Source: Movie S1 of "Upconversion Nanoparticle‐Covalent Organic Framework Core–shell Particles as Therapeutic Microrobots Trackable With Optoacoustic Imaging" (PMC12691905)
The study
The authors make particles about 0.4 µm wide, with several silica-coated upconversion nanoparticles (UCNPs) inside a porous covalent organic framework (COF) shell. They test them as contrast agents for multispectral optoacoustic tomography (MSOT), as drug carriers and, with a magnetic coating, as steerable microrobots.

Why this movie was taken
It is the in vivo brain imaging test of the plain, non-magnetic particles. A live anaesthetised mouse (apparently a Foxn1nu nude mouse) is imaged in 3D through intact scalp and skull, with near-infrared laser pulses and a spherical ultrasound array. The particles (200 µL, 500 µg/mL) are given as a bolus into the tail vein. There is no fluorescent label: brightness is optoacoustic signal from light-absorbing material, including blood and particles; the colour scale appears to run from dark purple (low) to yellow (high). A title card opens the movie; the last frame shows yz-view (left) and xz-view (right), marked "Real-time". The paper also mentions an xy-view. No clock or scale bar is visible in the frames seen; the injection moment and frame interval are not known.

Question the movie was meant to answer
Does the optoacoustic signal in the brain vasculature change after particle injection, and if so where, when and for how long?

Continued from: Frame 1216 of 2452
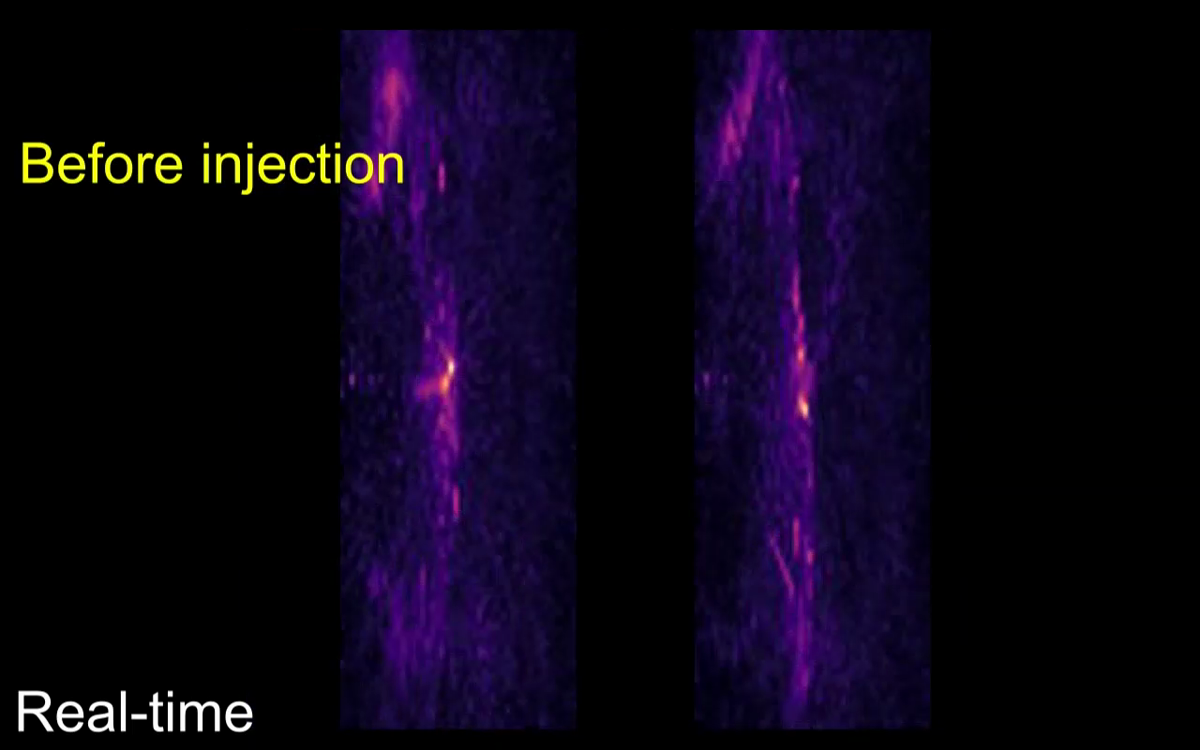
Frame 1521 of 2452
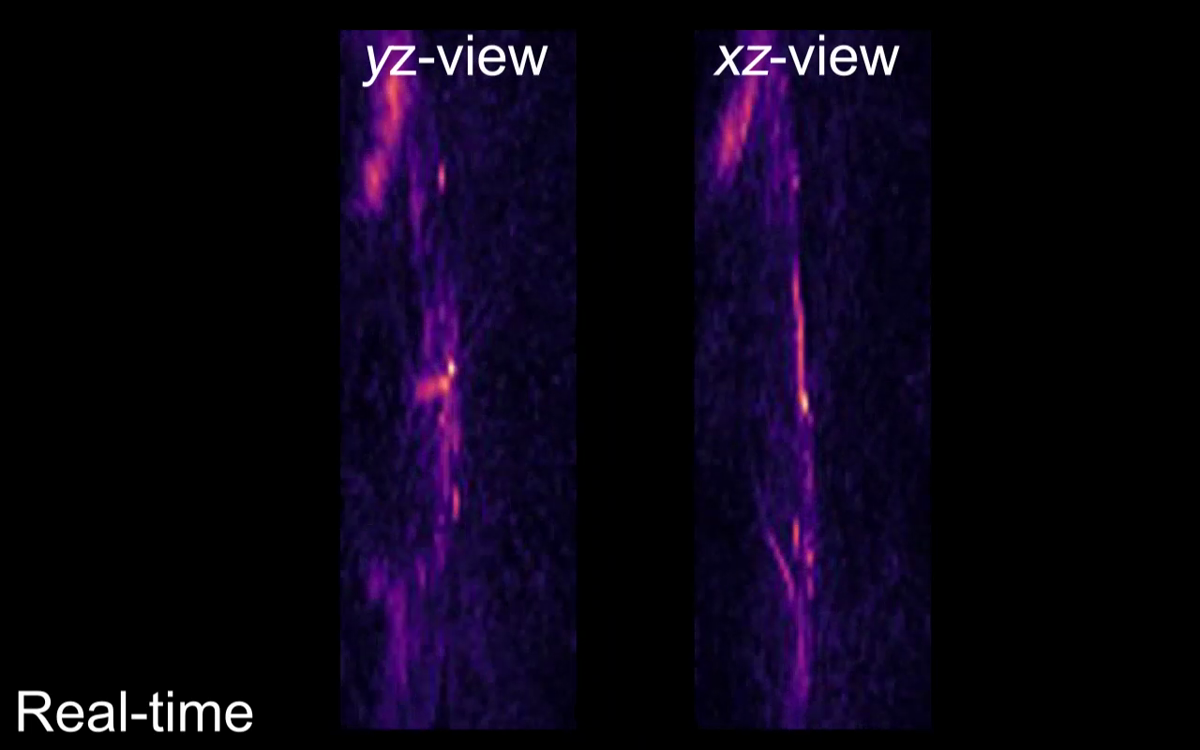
The brain circulation gives a clear, steady signal before any marked injection, so haemoglobin alone is probably enough to draw these vessels. Seen lengthwise, the superior sagittal sinus is a nearly continuous line at constant depth and strength. It turns patchy only in scattered single views, often with a spot flashing on the midline at the same level in both panels. Those spots occur at several depths, including above the scalp where there is no tissue, so they are detector disturbances and not particles. The label later disappears without a step in any vessel.

The brightest fixed point lies at the posterior end of this bright stretch of sinus, just off the midline, and stays there throughout. It therefore exists without particles.

A deeper vessel rises obliquely toward the surface at the posterior midline, and its depth matches the short branch beside the sinus in the other panel. It could be the straight sinus, which drains deep brain toward the confluence, though this is a guess. The sinus here is only about as strong as this oblique vessel, a useful particle-free reference.

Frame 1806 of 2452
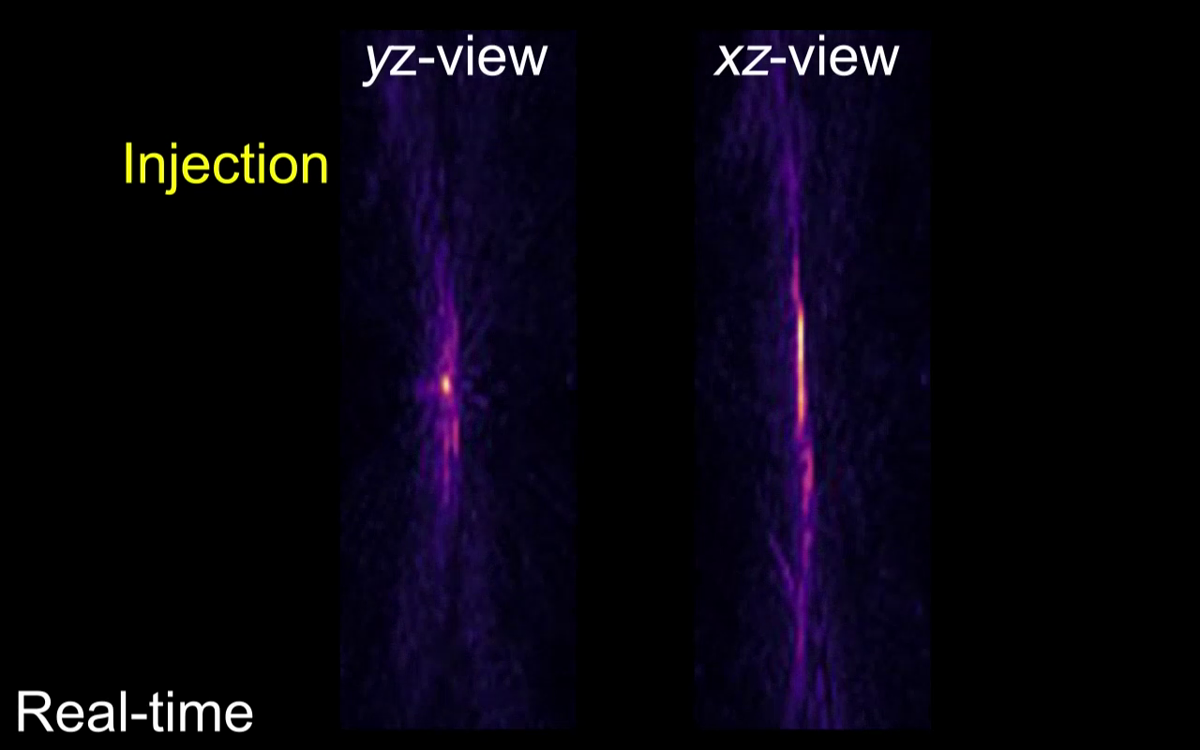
The injection period shows a probable first pass of the bolus from deep and lateral vessels to the sinus. The vessels stay unchanged for about 15 frames after "Injection" appears. A beaded line below the sinus then becomes strong, rising toward the surface as it runs posteriorly, and vessels down the brain's sides brighten. That line fades as veins beside the midline intensify, and finally the superior sagittal sinus takes over.

This is the order expected for arteries, cortical veins, then sinus. The deep line could be the midline anterior cerebral (pericallosal) artery, which runs under the sinus; an acoustic echo is possible, but an echo of the sinus should peak with it, not long before. The flickers match the view from above, so this is the same recording, and the beaded midline seen there was mainly this deep line. The changes that began there before the label follow it here, so label timing is only approximate.

The sinus and oblique vessel keep their depth, so head movement is unlikely to explain the sequence. The cross-section's brightest point moves from the fixed absorber beside the sinus to the sinus itself, which is not a shift. Display rescaling exaggerates the loss in other vessels, including the glow near the eye.

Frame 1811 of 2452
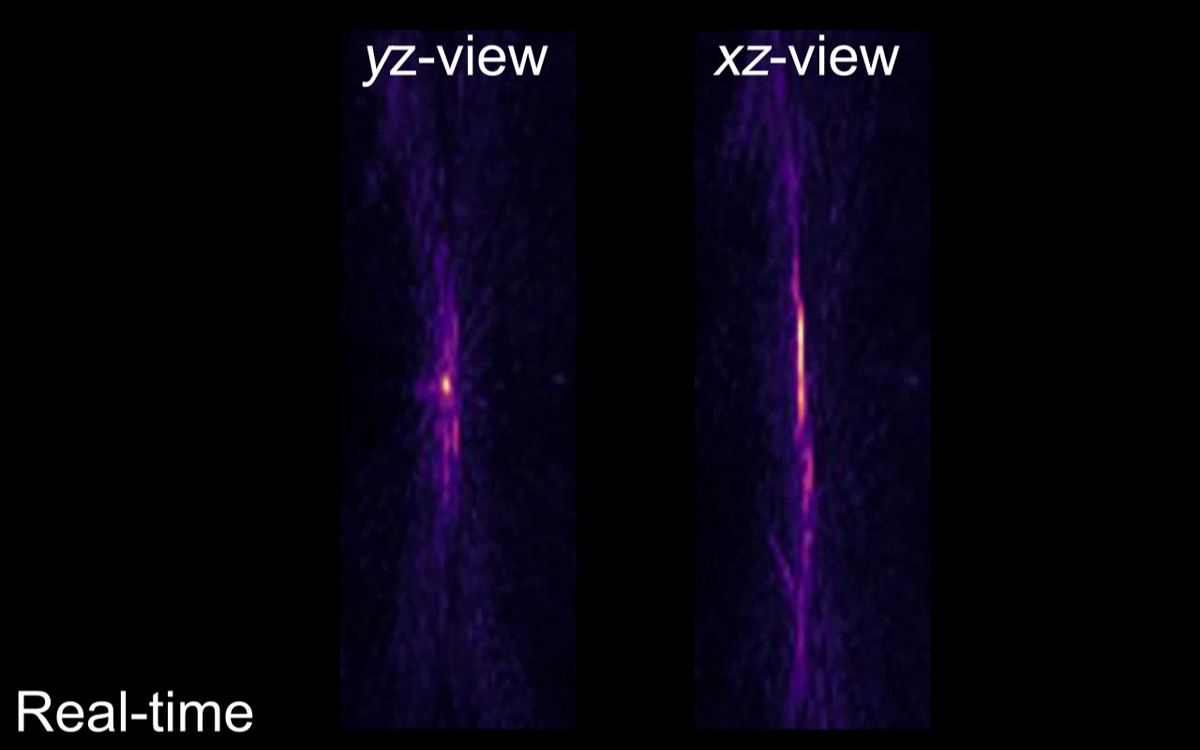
The circulation does not visibly change as the "Injection" label goes. The superior sagittal sinus keeps its strong, nearly continuous signal, the cortical vessels on either side stay weak beside it, and the posterior oblique vessel holds its depth and brightness. Only the faint background flickers.

The label's removal may mark the end of the injection, but a few frames are probably too short to test what follows, and the label's timing is only approximate. A mouse's blood usually takes several seconds to complete a circuit, so particles already mixed into it should keep circulating after delivery stops.

The coming frames can test how long the sinus's gain lasts. Since each frame is scaled to its brightest point, now in the sinus, falling particle levels there would not show as a dimmer sinus. They would show as the other vessels, the glow near the eye and the background all brightening together beside it.

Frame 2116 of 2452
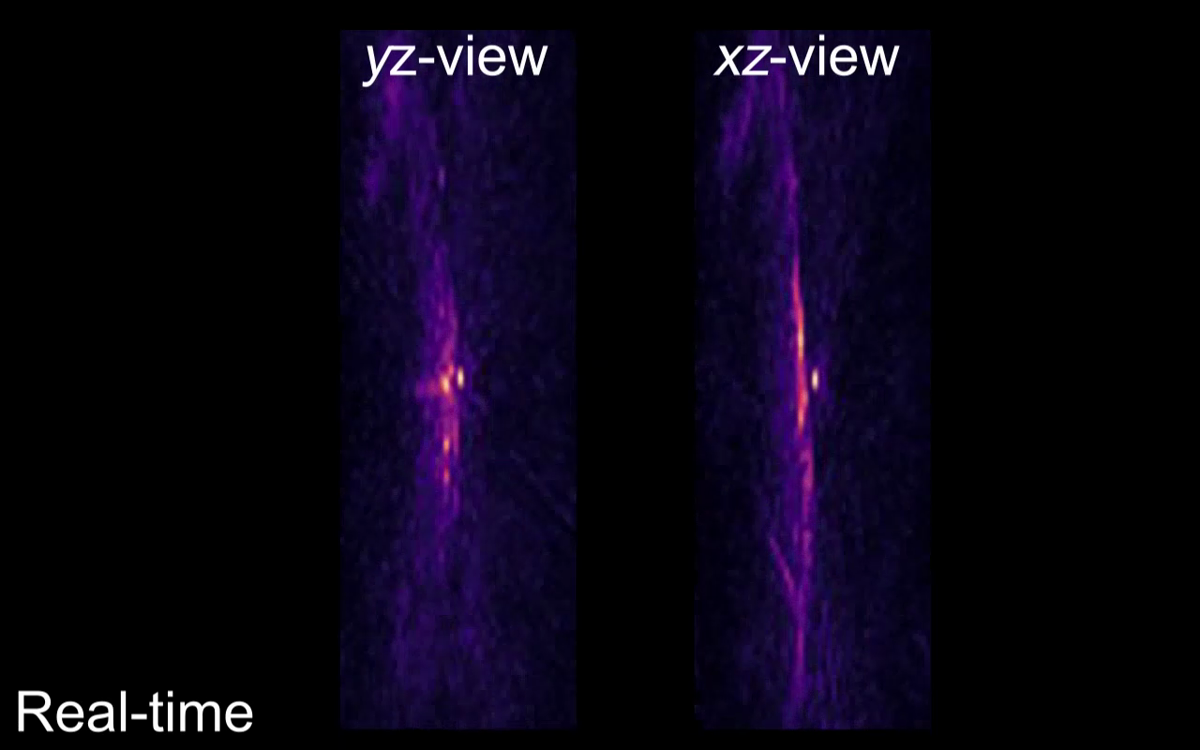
The venous system gradually loses its concentration of signal in the superior sagittal sinus, as expected if the bolus is mixing or partly clearing. The sinus keeps its depth and displayed strength. Meanwhile the posterior oblique vessel, the flanking cortical vessels, the glow near the eye and the background all brighten together. With each frame scaled to its brightest point, a joint rise of such unlike structures is most simply read as a fall of the sinus relative to them. It goes from about 3.4 to 2 times the oblique vessel, still above the near-equality seen before injection. Dilution of the first bolus into the whole blood volume could explain this without liver and spleen clearance; slow changes in light delivery remain possible. A fixed spot in a cortical vein beside the midline rises faster than its neighbours.

At the end, an intense compact spot appears just outside the vascular sheet, toward the scalp, in both views. It lies midway along both views, like spots that flashed there before injection, so it is almost certainly a detector disturbance on the array's axis rather than a particle cluster in a scalp vessel.

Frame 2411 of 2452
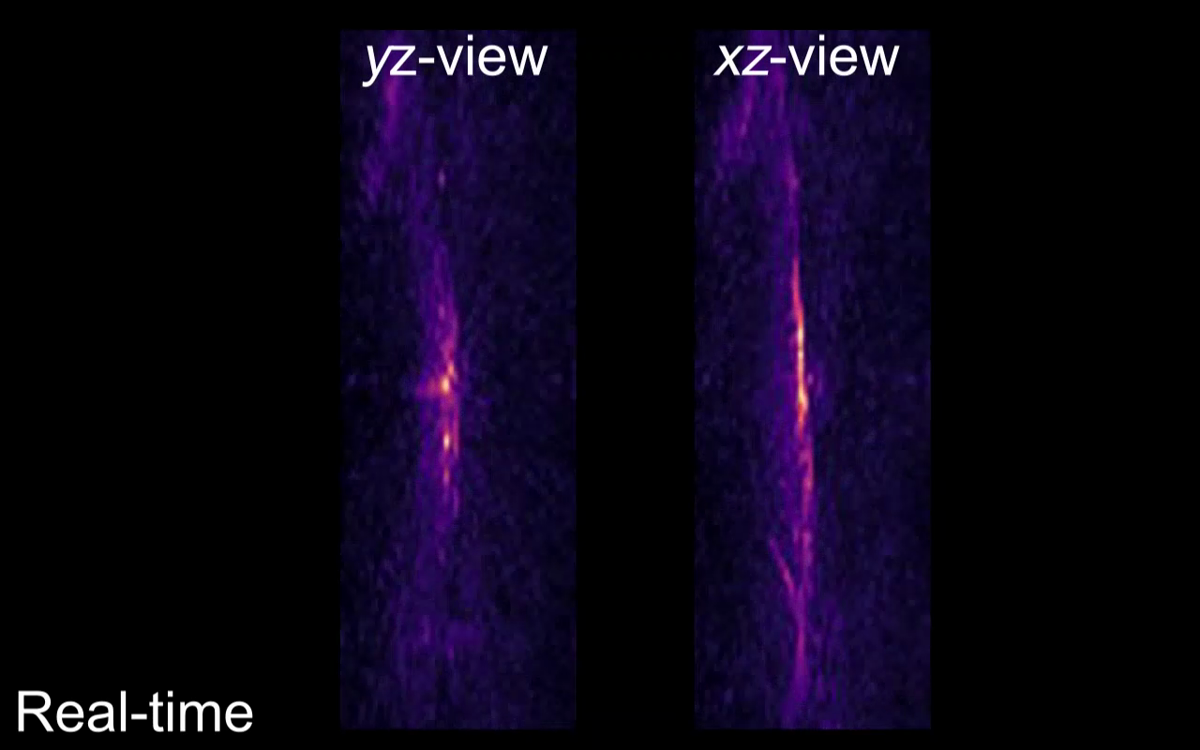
The superior sagittal sinus settles into a nearly steady state relative to the vessels around it. It holds its depth and remains about twice as strong as the posterior oblique vessel; the flanking cortical vessels and the glow near the eye also stay level. The sinus's decline relative to its neighbours has therefore slowed or stopped, and it remains above its pre-injection level. Particles may persist in the blood beyond this stretch of unknown length. A slow loss shared by all vessels would not show, because each frame is scaled to its brightest point.

The intense spot is gone by the next view, and the sinus's brightest stretch recovers with it, so that patchiness was display rescaling rather than loss of signal from the blood. Similar spots then flash at the same level in both views, some beside the sinus, some far below it and some above the scalp where no vessel exists. This confirms a detector disturbance over a particle cluster.

The fixed spot in the cortical vein stays bright to the end, which suits a lasting feature of the vessel. The background flickers in graininess without a clear trend.

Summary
Arteries supply the mouse brain's capillaries, and cortical veins drain them into dural sinuses. Haemoglobin makes these vessels visible before injection; circulating particles could add absorption along the same route. No clock is shown, so times are frame numbers. The side views from frame 1216 replay the recording seen from above, 1200 frames later, with about 145 extra baseline frames. Each frame is scaled to its own brightest point, so only comparisons within a frame are safe.

Before injection the vessels are steady. From about 376 above and 1576 from the side, flank vessels and a deep midline line brighten first, peaking near 390. The anterior cortical veins follow at about 420 and are strongest near 465. The superior sagittal sinus rises at about 480-505 and peaks against the background near 600. Its advantage then shrinks and steadies, staying above baseline to 1211 (side view 2411).

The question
Largely yes. The signal changes around injection, in the order deep and lateral vessels, cortical veins, sinus. That is the sequence a first pass of absorbing particles should give, although arterial identity is inferred. Vessel positions and depth stay nearly fixed, so head movement explains it poorly. Relative to the background, the sinus goes from about 7 before injection to 15-17 near 560-660, then 10-11 by the end of the view from above. This suggests partial dilution or clearance with some particles persisting, but the background is an imperfect reference.

The change starts just before the "Injection" label from above but just after it from the side, so labels do not time it exactly. Real duration, absolute concentration and complete clearance cannot be determined. The paper's other brain movie, with magnetic particles, shows a similarly quick rearrangement near injection; none of the three movies shows a saline control, so effects of injected fluid on blood volume or oxygenation are not excluded.

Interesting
First, a deep beaded midline line appears for about 50 frames before the veins brighten (1576 to about 1626 from the side). It could be the pericallosal branch of the anterior cerebral artery, seen only while the bolus passes. I am confident of its depth and timing, less of its identity; an echo or reconstruction artefact is possible. Registered arterial angiography and unscaled data would test it.

Second, an anterior cortical vein has a stationary bright spot (1211), also bright at the matching lateral position late in the cross-section (2411). The same stretch was the vein's brightest before injection and during its first brightening (421-491). A bend or junction is therefore likelier than wall-bound particles. Confidence is fairly high. High-resolution angiography before injection, then histology for particles, would distinguish them.

Third, an oblique vessel joins the posterior midline from below and keeps its place (1806, 2411). It could be the straight sinus, offering a view of deep venous drainage. I am fairly sure it is a vessel, less sure of its identity. Registered magnetic resonance or contrast CT venography could identify it.

